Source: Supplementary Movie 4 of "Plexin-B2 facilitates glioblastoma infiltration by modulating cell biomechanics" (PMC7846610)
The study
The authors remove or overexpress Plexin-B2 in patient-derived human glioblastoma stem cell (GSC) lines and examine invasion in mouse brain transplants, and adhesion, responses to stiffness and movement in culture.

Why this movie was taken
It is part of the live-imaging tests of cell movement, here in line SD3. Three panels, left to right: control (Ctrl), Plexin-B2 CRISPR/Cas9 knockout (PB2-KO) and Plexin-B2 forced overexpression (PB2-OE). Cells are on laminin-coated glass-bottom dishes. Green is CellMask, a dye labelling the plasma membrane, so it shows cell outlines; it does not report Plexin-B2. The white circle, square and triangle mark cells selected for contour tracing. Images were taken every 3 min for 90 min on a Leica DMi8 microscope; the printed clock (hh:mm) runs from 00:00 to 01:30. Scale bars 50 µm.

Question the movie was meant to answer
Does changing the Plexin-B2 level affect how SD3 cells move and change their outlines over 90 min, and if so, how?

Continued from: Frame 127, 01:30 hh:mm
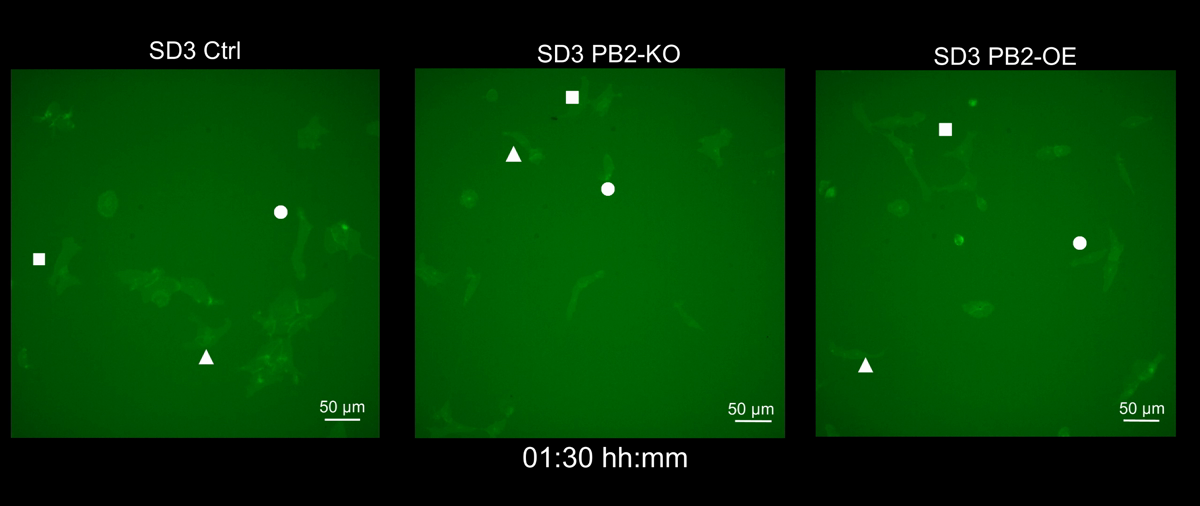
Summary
Glioblastoma cells crawl by pushing out actin-driven membrane, anchoring it to laminin through integrins, and releasing and pulling in the rear by actomyosin tension. Plexin-B2 is known from other work to tune both adhesion and contractility; in human embryonic stem cells, overexpression lowers and knockout raises RAP1/2 activity (PMC8517024). Here most cells protruded and withdrew faster than they travelled. Control cells repeatedly extended and folded back processes at the chain's free end and internal contact (00:03–01:03). The cluster's sheet opened by 00:27, narrowed to a tail by 00:39 and was absorbed by 00:51, and a gap widened within the cluster.

Knockout links broke at the upper right (by 00:39), at the left (by 00:42) and above the circle (by 01:24), while new contacts formed at the lower edge (00:12) and in the central pair (00:51). The freed lower-left cell is one cell throughout: it moved roughly 120 µm by whole-cell migration and met the lower group at about 01:18. Among overexpressing cells, the central one shrank and rounded, while others lengthened: a rounded cell became a spindle, the triangle-marked cell became bipolar, and two groups near the square nearly touched by 01:30.

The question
This movie answers the question only partly. Cells remodel their outlines without Plexin-B2 and with excess Plexin-B2, so neither change abolishes protrusion or retraction. Averaged along all visible outlines, edges shift by about 1 µm per 3 min in every condition; over 30 min the values are about 3.0 µm in control, 3.9 in knockout and 2.8 in overexpression. The authors' caption calls knockout and overexpressing cells more static in locomotion; this field alone does not show that, and its largest displacement is in knockout. But outline shift is not locomotion, one migrating cell and a few others weigh heavily, and the control field holds a large cluster. Each condition has one field, with different starting density and contacts. Tracking of nuclei and contours across replicate fields is needed.

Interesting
First, the lower-left knockout cell moved at about 0.8 µm/min while tied to its neighbours and about 1.6 µm/min in the half hour after the strand broke. Release of the contact may have freed it, or a stronger front may have both broken the strand and driven the cell. I am confident of the migration, less of the cause. Severing such strands by laser in knockout, re-expressing and control cells, with traction imaging, would separate these.

Second, control protrusions recurred where two chain cells meet (00:18, 00:36, 00:57). That contact may keep a lasting focus of actin assembly. I am confident of the recurrence but not of its cause. Imaging LifeAct and a Rac activity sensor, with Arp2/3 inhibition, would test this.

Third, the central overexpressing cell briefly spread to about 800 µm² (00:24), then shrank to a small, bright, rounded body of about 280 µm² by 01:12 and remained so at 01:30. It could be contracting, entering mitosis or dying; CellMask cannot distinguish these. Another overexpressing cell went the opposite way, from rounded to a spindle, so rounding is not a general effect here. Confidence in the rounding is high, in any Plexin-B2 link low. A chromatin label, a caspase reporter and ROCK inhibition would separate them.

